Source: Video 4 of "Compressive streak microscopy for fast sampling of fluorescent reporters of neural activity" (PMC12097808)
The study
The authors build a one-photon fluorescence microscope meant to sample neural activity faster than the camera's frame rate. A micromirror device lights only small circles over chosen neurons, and a galvo mirror sweeps the image across the camera once per exposure, so each neuron is drawn as a short line and position along it encodes time within the frame.

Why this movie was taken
It is the raw streak recording from the live-animal test. A 6-day-old Casper zebrafish larva, paralysed with α-bungarotoxin and embedded in agarose, expresses nuclear GCaMP6s in neurons (elavl3:h2b-GCaMP6s; brighter when calcium rises). The targets are dorsal habenula neurons; no stimulus is described. Single grey panel, field about 289 × 217 µm (800 × 600 pixels, shown upright). The original was recorded at 20 Hz for 1 min; the file has 156 frames and no printed clock, so the time per frame is uncertain. The slanted lines come from the mirror sweep, not from movement.

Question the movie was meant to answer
Can the fluorescence of individual targeted neurons be followed over time in streaked images, and how does it vary between neurons?

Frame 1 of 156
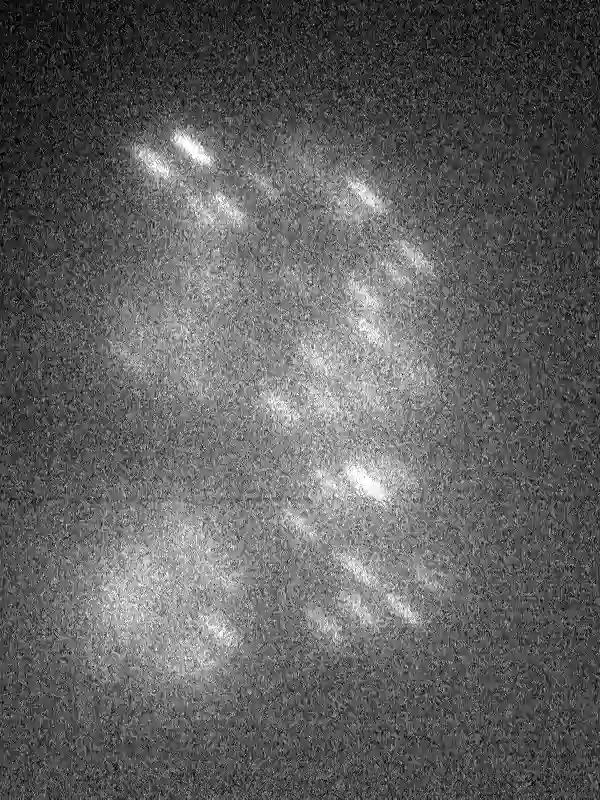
The dorsal habenulae are paired clusters of densely packed neurons in the roof of the diencephalon. From other work, they receive forebrain and sensory-related input, including olfactory and visual signals that differ between left and right, and send axons through the fasciculus retroflexus to the interpeduncular nucleus, influencing fear and other behavioural states. Habenular neurons also fire without a stimulus, so this paralysed larva tests ongoing activity. Spikes open voltage-gated calcium channels; calcium spreads into the nucleus and brightens H2B-GCaMP6s, which keeps each signal within one cell body but makes it rise and decay slowly, typically over seconds.

At this moment roughly twenty targeted neurons are distinguishable, each nucleus drawn as a short streak, in a larger and a smaller group separated by a dimmer gap. These are possibly the two habenulae, though no body axis is marked. A few nuclei are far brighter, notably a pair at the outer end of the larger group and one in the smaller group beside the gap, while others barely exceed the haze, probably scattered and out-of-focus light from labelled cells. Higher calcium could explain the bright nuclei, but so could stronger expression or better focus; only change over time can separate these.

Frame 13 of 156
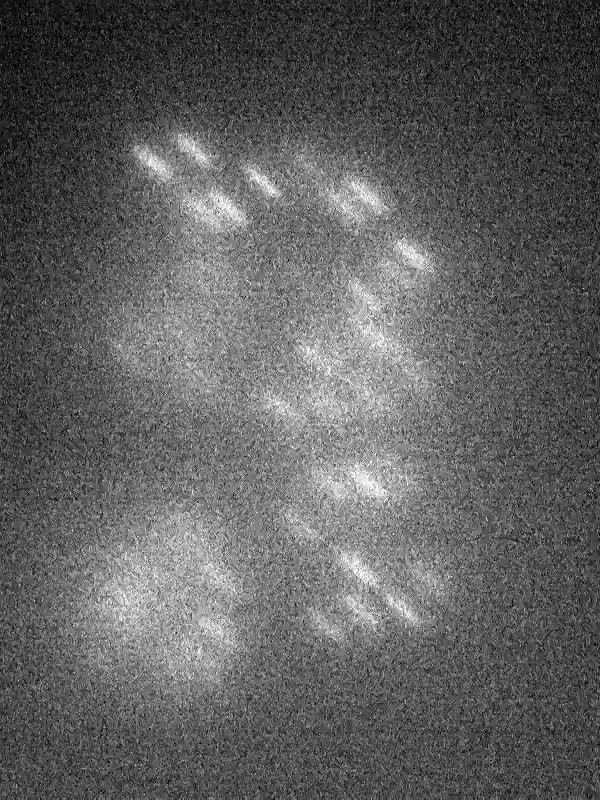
Habenular neurons fire without any stimulus described, and the first rises are partly shared. Over frames 1–4 a flank neuron in the larger group goes from moderate to among the brightest, a faint neuron near the bright outer pair begins to brighten, and two smaller-group neurons rise with them. This could be common input or chance; four cells cannot decide. The flank neuron holds to about frame 8, then fades partly by frame 13. This fast rise and slower fall fits a burst of spikes loading the nucleus with calcium, followed by pumping and buffering while GCaMP6s releases its calcium slowly. The neuron near the outer pair climbs in two stages instead, sagging around frame 10 before rising again, probably through repeated firing. The two smaller-group neurons peak by frames 4–6 and subside.

Afterwards the cells diverge. The brighter member of the outer pair loses about a third of its signal while its partner stays lit, and the bright neuron beside the gap holds briefly, then fades. Much of their initial brightness was therefore probably calcium left from earlier activity, rather than strong expression alone. Neighbours rising while others fall argues against bleaching, lamp drift or a uniform focus change as the main cause.

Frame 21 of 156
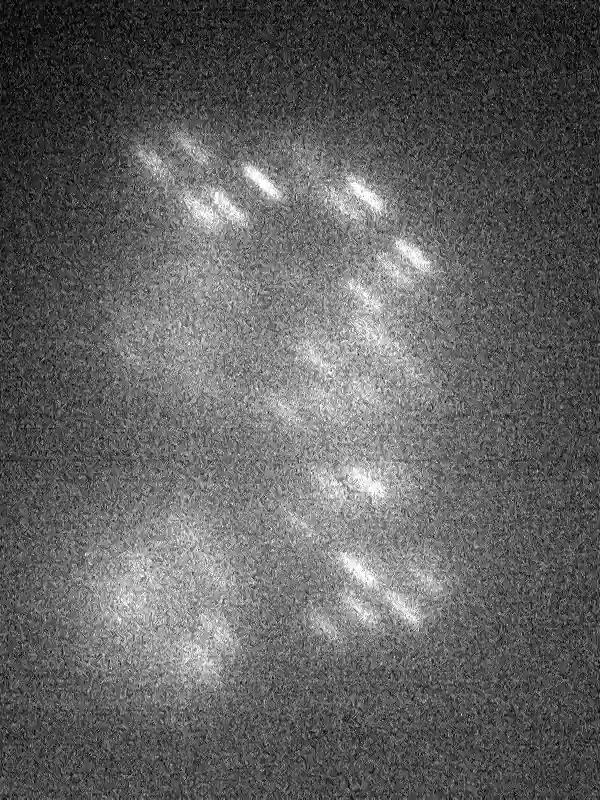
Activity passes between sets of habenular neurons, then several cells rise at once at frame 21. Before that, both members of the outer pair fade together, including the partner that had stayed lit, as expected if their firing has slowed and nuclear calcium is being cleared. The neuron next along the edge climbs to a bright plateau by about frames 17–20 and holds it, so it is probably still firing repeatedly.

Farther round the flank, two neurons brighten at nearly the same time, around frames 17–18, and a dimmer nucleus beside one of them becomes distinct from about frame 16. In other larval zebrafish recordings, nearby habenular neurons can share spontaneous activity, so common input is plausible, though light spilling between adjacent nuclei could contribute.

At frame 21 at least four smaller-group neurons, including the one beside the gap, step up within a single frame after sagging. Two larger-group flank neurons step with them while several other flank cells keep fading, so a gain or focus change is an unlikely cause. A shared drive reaching mainly the smaller group is the simpler reading, but later frames must show whether these rises persist.

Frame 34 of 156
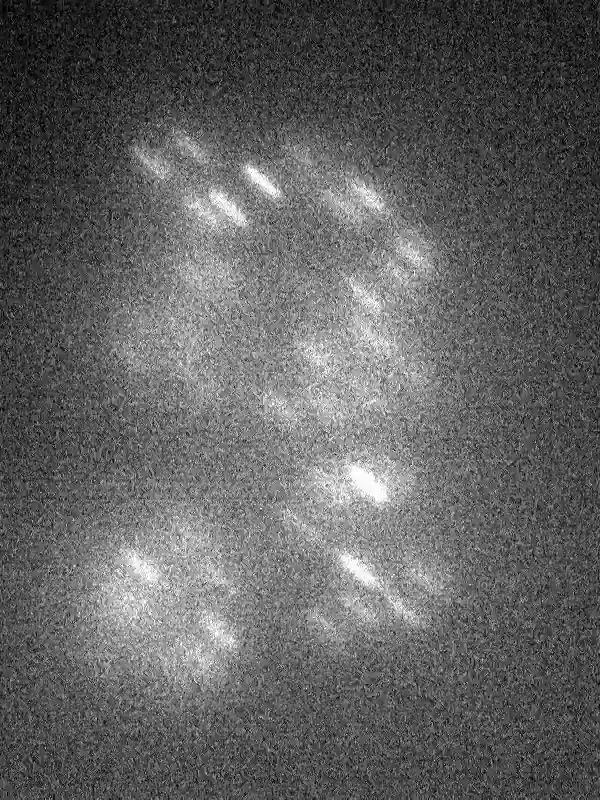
The strongest activity now moves to the smaller group, where a neuron beside the gap loads its nucleus with calcium over several frames. It brightens from moderate at frame 21 to the brightest cell in view by about frame 27, then stays high. A climb in steps followed by a plateau suggests a train of spikes whose calcium adds up faster than it is cleared, although display clipping could flatten the peak.

Meanwhile the two flank neurons that rose together around frames 17–18 both fade by frame 34. A shared rise and fall strengthens the case for common input, still from a single episode. The plateau neuron farther along the edge remains bright, so its firing probably continues.

In the diffuse patch apart from the two groups, two neurons become distinct from about frame 30, one of them clearly brightening by frames 32–34. That patch therefore contains responsive neurons that were barely visible at low calcium, rather than haze alone.

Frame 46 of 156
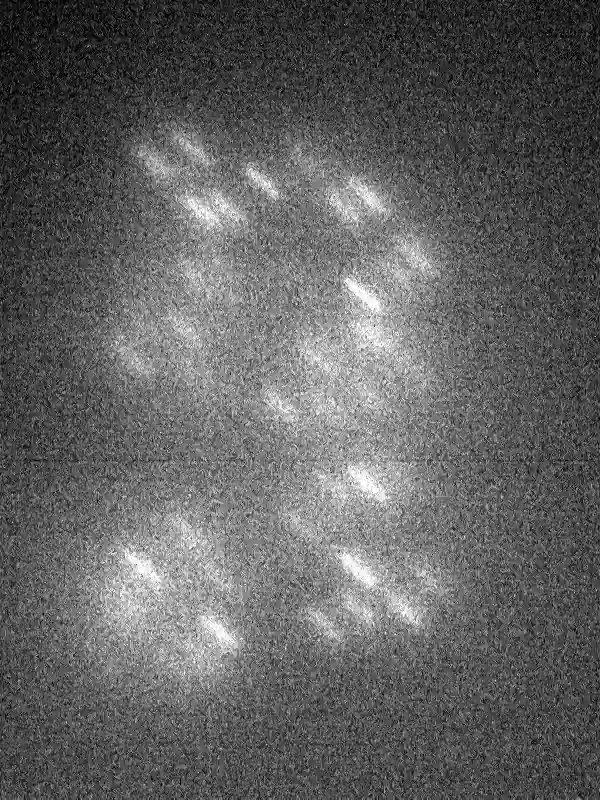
Firing shifts again, and the cells that had led are now clearing calcium. The smaller-group neuron beside the gap stays at its peak until about frame 38, then dims gradually while remaining bright. The long-plateau neuron on the larger group's edge also declines from about frame 40. Both decays are slow, as expected if spiking slows and nuclear calcium and GCaMP6s take time to recover.

Meanwhile a neuron on the inner side of the flank climbs from about frame 40 and becomes one of the brightest in its group. Near the outer pair, two adjacent nuclei trade places: one fades as its neighbour brightens, which spilled light alone would not produce. Both neurons in the separate patch strengthen, one by frames 36–40 and the other more clearly by frame 42, confirming that it holds active cells.

On the larger group's hazy opposite side, two faint nuclei emerge around frames 42–46, probably because their calcium rises above the background.

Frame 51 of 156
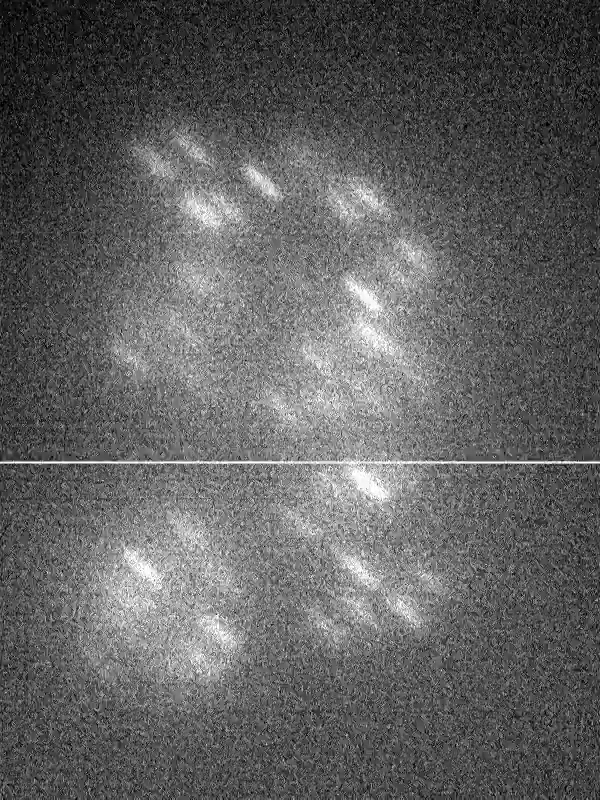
Calcium is now clearing from some habenular neurons while others beside them hold theirs, with no large new burst. In the smaller group, a bright neuron deeper in the group dims steadily through frame 51, whereas the one nearest the gap stays near its earlier brightness. Different spike rates, or different times since the last burst, would explain this better than a drift in light or focus, which should affect both.

The separate patch shows the same split: one of its two active neurons weakens while the other stays bright. On the larger group's flank, the recently activated inner neuron holds most of its signal, so it is probably still firing. A neighbour stands out more clearly by frames 49–51, perhaps a modest calcium rise. Of the two nuclei that emerged on the hazy opposite side, one sinks back toward background, suggesting a brief, weak episode.

The full-width line at frame 51 is most likely a camera or file artefact, not neural activity.

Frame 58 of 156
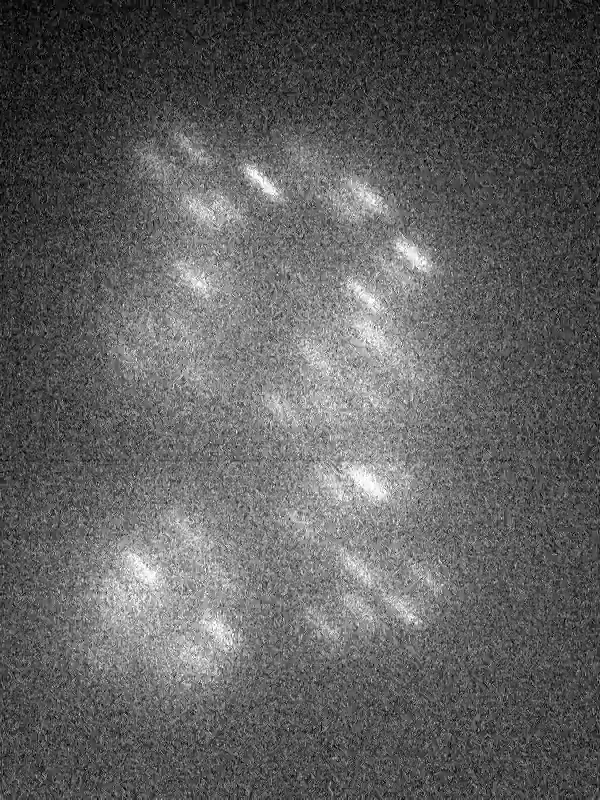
Three neurons of the larger group enter a new active phase while most of their neighbours clear calcium. At the outer flank, one neuron jumps from faint to among the brightest cells between frames 52 and 53 and stays high through frame 58. That steep onset fits a dense burst of spikes, and the plateau fits continued firing, slow H2B-GCaMP6s decay, or both. The next neuron along the edge brightens at the same time, but more modestly, and is already falling by frames 57–58, so its burst was probably shorter. These may be the two flank cells that rose together around frames 17–18; if so, a second shared onset strengthens the case for common input. On the opposite side, a third neuron emerges from haze by frame 55 and persists, too far away for spilled light to explain it.

The inner flank neuron and the active cells near the outer pair dim, so their firing has probably slowed. The smaller-group neuron beside the gap stays bright, which argues against a general loss of signal.

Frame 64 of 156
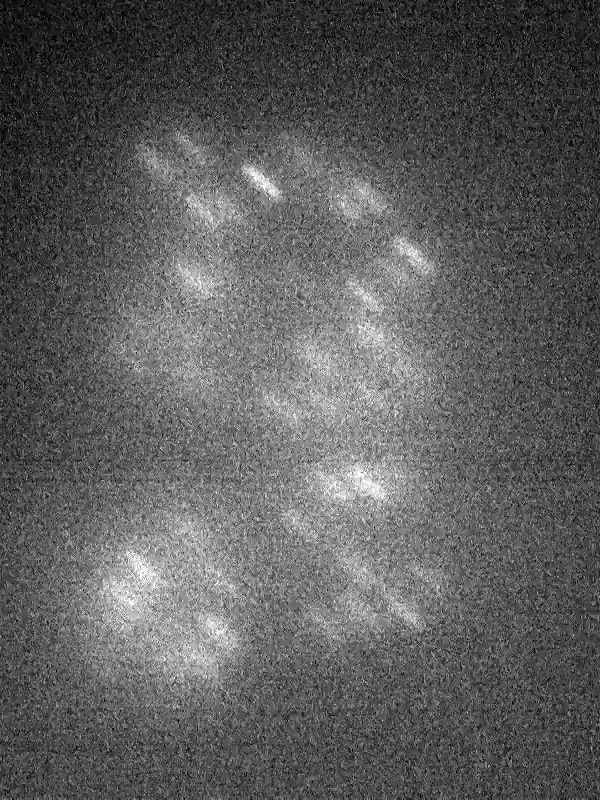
Most of the habenular neurons that fired in the last phase are now clearing nuclear calcium, while weaker neighbours become active beside two of the brightest cells. On the larger group's flank, the neuron that jumped around frame 53 declines slowly and remains distinct, the inner flank neuron sinks further, and the neuron that had emerged on the opposite side softens a little. This gradual loss, after a much steeper onset, fits reduced spiking followed by calcium removal and slow H2B-GCaMP6s recovery. One neuron at the group's outer edge stays bright, so it is probably still firing.

In the smaller group, the long-bright neuron beside the gap dims, yet its adjacent nucleus becomes clearer from about frame 60, with some flicker. In the separate patch, a second nucleus emerges next to the brightest one around frames 61–62 and persists to frame 64. Since neither bright neighbour gains signal, spilled light is an unlikely cause; modest calcium rises in these cells are more plausible.

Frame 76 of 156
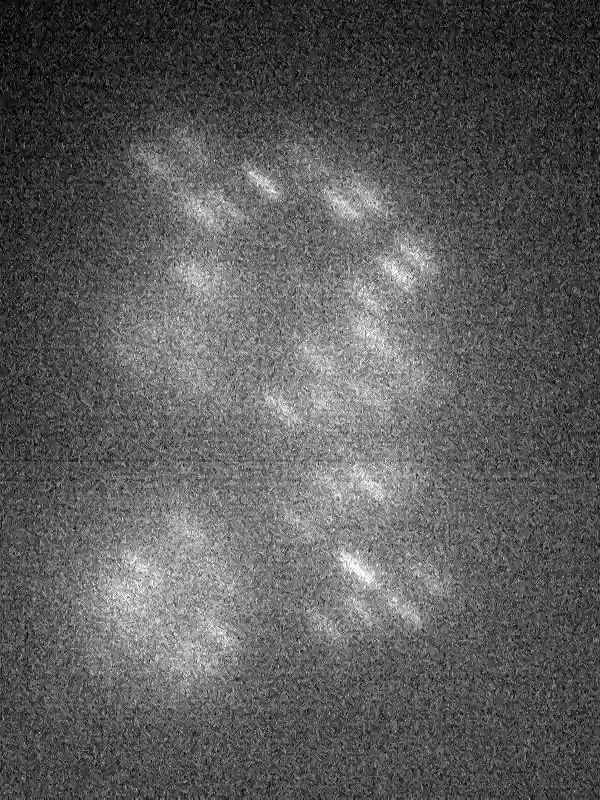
A few habenular neurons in both groups enter a new active phase almost together, just as cells that had stayed bright clear calcium. In the smaller group, a neuron away from the gap brightens by frame 66, fades again by about frame 72, then roughly doubles between frames 73 and 76 to become the brightest cell in view. These look like two separate bursts, the second denser.

At frame 76 a flank neuron in the larger group also more than doubles within a single frame, beside a partner that changes little, so spilled light is not the cause. Farther along that edge, the dimmer member of another adjacent pair rises past its nearly steady partner, and a neuron facing the gap rises more modestly. Four cells are few enough for chance to explain the coincidence, though shared input is possible; later frames must show whether the rises persist.

Meanwhile the smaller-group neuron beside the gap, the long-bright edge neuron and the active cells of the separate patch dim gradually, probably because their spiking has slowed. The opposing changes argue against illumination or focus drift as the main cause.

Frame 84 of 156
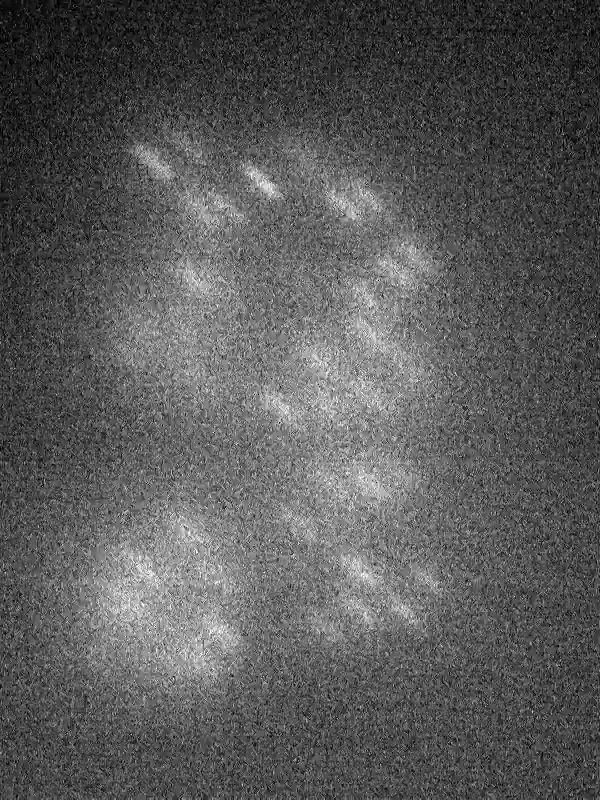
The neurons that became active almost together are now clearing nuclear calcium, so their shared phase was brief. The smaller-group neuron, brightest at frame 76, fades gradually to a moderate level by frame 84, far more slowly than its jump. The flank neuron in the larger group also falls back toward its neighbours, losing about half of its rise in seven frames. This fits short bursts followed by calcium removal and slow H2B-GCaMP6s recovery. The similar rise and fall in two groups keeps shared input plausible, but a single episode of a few cells cannot exclude chance.

The neuron facing the gap confirms its rise, staying distinct through frame 81 before softening. In the separate patch, one neuron flickers above the haze around frames 77–80 without a clear sustained rise, so no burst can be claimed there.

At the larger group's outer end, another neuron climbs steadily to become one of the brightest cells, probably through repeated firing, while the long-bright edge neuron stays high. These cells argue against a general loss of light or focus.

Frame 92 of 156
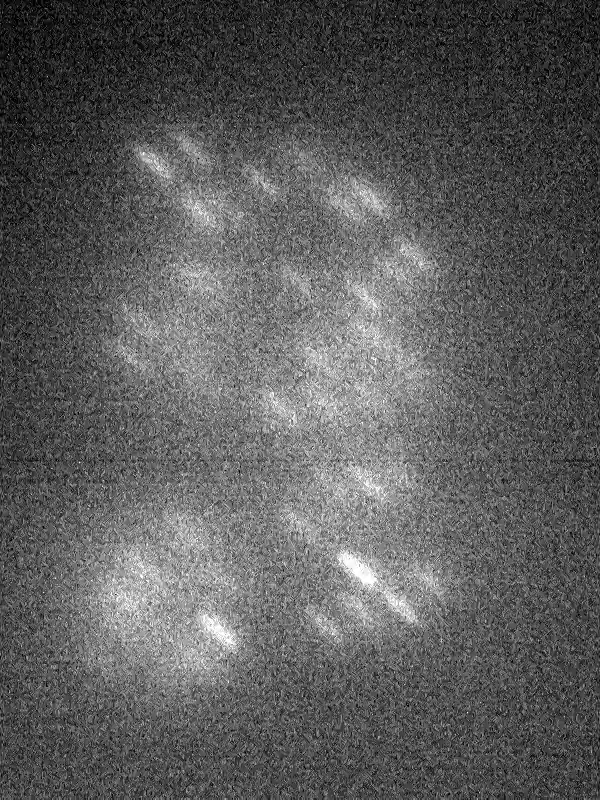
Around ten habenular neurons fire together at frame 92, the widest shared onset so far. The smaller-group neuron that led at frame 76 holds a moderate level until frame 91, then doubles within one frame to become the brightest in view; a neighbour had already brightened at frame 91. At frame 92 the larger group joins: both members of the outer pair, two flank neurons and an inner-flank neuron step up, one deep neuron appears from almost nothing, and another emerges on the hazy opposite side. A further smaller-group cell and the gap-side neuron also rise.

In the separate patch, a neuron already climbing since about frame 86 gains again. The responders span almost the whole field, the streaks do not sharpen or shift, and several targeted neurons, some right beside a responder, do not change. A focus jump or spilled light is therefore unlikely. So many simultaneous onsets fit a common input better than chance; from other work, forebrain input drives ongoing habenular activity (PMC9450562), though its source cannot be seen here.

The long-bright edge neuron fades through all of this, clearing calcium, so even a broad event leaves some cells out.

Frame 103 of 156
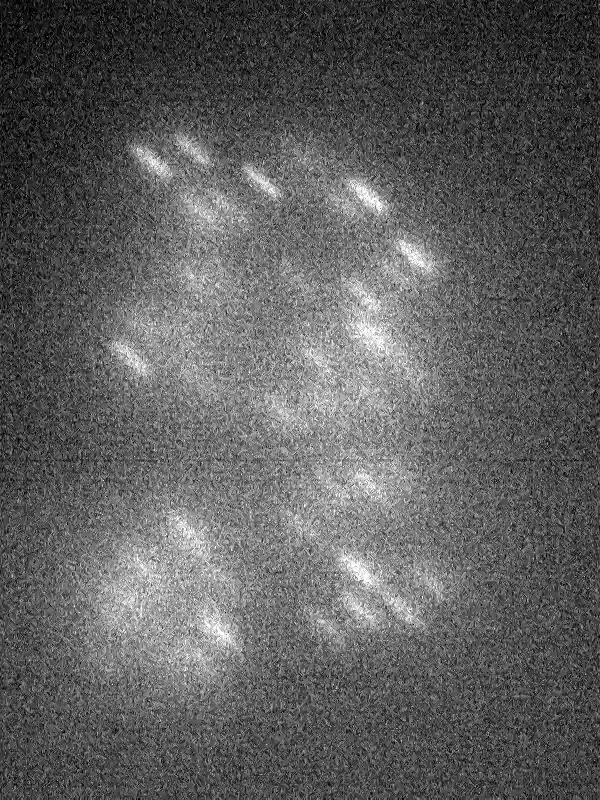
Habenular activity spreads through the larger group in two waves. The shared onset at frame 92 proves real: most of the neurons that stepped up stay raised for several frames. One flank neuron builds fastest, becoming one of the brightest cells by frame 93 and peaking near frame 96 before it slowly clears calcium. One member of the outer pair climbs longer, to a peak near frame 100, as if firing continued, while its partner holds a low level. On the hazy opposite side, one neuron climbs gradually across the whole interval.

At frame 103 about eight neurons rise together. The next neuron along the flank nearly doubles in one frame, and a nucleus at the flank's inner side almost doubles. The dimmer outer-pair member, the edge neuron near it (already climbing since about frame 99) and the flank neuron from the first wave also strengthen, and a second patch nucleus becomes clearer. A second broad onset so soon after the first strengthens the case for a shared input, reaching partly different cells each time.

The brighter outer-pair member, the smaller-group leader and the bright patch neuron fade over the same frames, which argues against a global gain in light or focus.

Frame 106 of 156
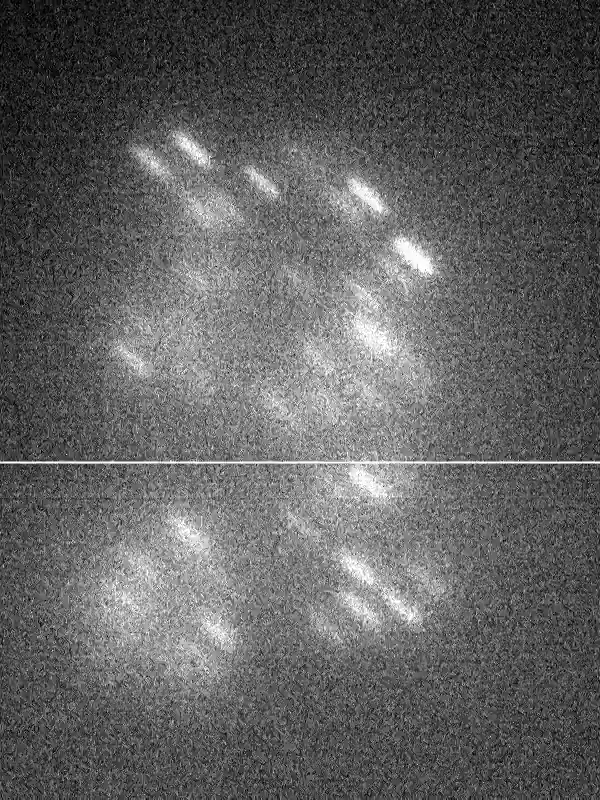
The second wave in the larger group continues, confirming that the latest rises were real bursts. The flank neuron that began to brighten by frame 103 jumps again at frame 104 to become the brightest cell and stays there, probably because dense firing is loading calcium faster than its nucleus can clear it, although display clipping may hide further change. The inner-flank neuron also strengthens and holds, while the flank neuron that fired first remains bright.

Activity now reaches beyond these cells. The smaller-group neuron beside the gap climbs steadily through frames 104–106, its rise preceding the full-width artefact line at frame 106, and another member of that group strengthens beside the slowly dimming leader. In the larger group's outer pair, one neuron brightens as its partner fades, so neither spilled light nor a shared gain explains the switch. The opposite-side neuron is already dimming, suggesting a briefer episode. Overlapping rises in both groups fit shared input, but do not establish it.

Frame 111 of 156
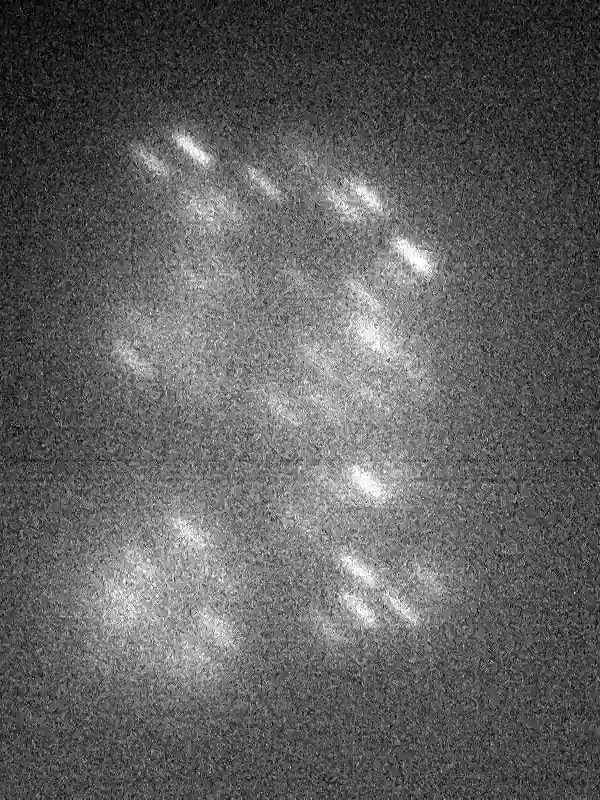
The second wave stops spreading, and two more cells fire late while many of its members hold their calcium. Beside the flank neuron that fired first, a nucleus that was only a faint smudge becomes distinct within one frame, at frame 108, and is still visible at frame 111. Its bright neighbour is fading over the same frames, so spilled light does not explain the rise; a short burst of spikes is more likely. In the smaller group, another neuron climbs over frames 105–109 to become distinctly brighter before softening. The delay of these cells could reflect weaker input or a higher threshold, or simply independent firing.

The brightest flank neuron keeps its signal, and so do the inner-flank neuron that rose at frame 103, the smaller-group leader and the neuron beside the gap, so all are probably still firing or clearing calcium slowly. By contrast, the opposite-side neuron and the patch's distinct nuclei dim gradually, consistent with reduced spiking and calcium removal. In the outer pair, one member stays bright while its partner sinks further, so the earlier switch was a lasting divergence.

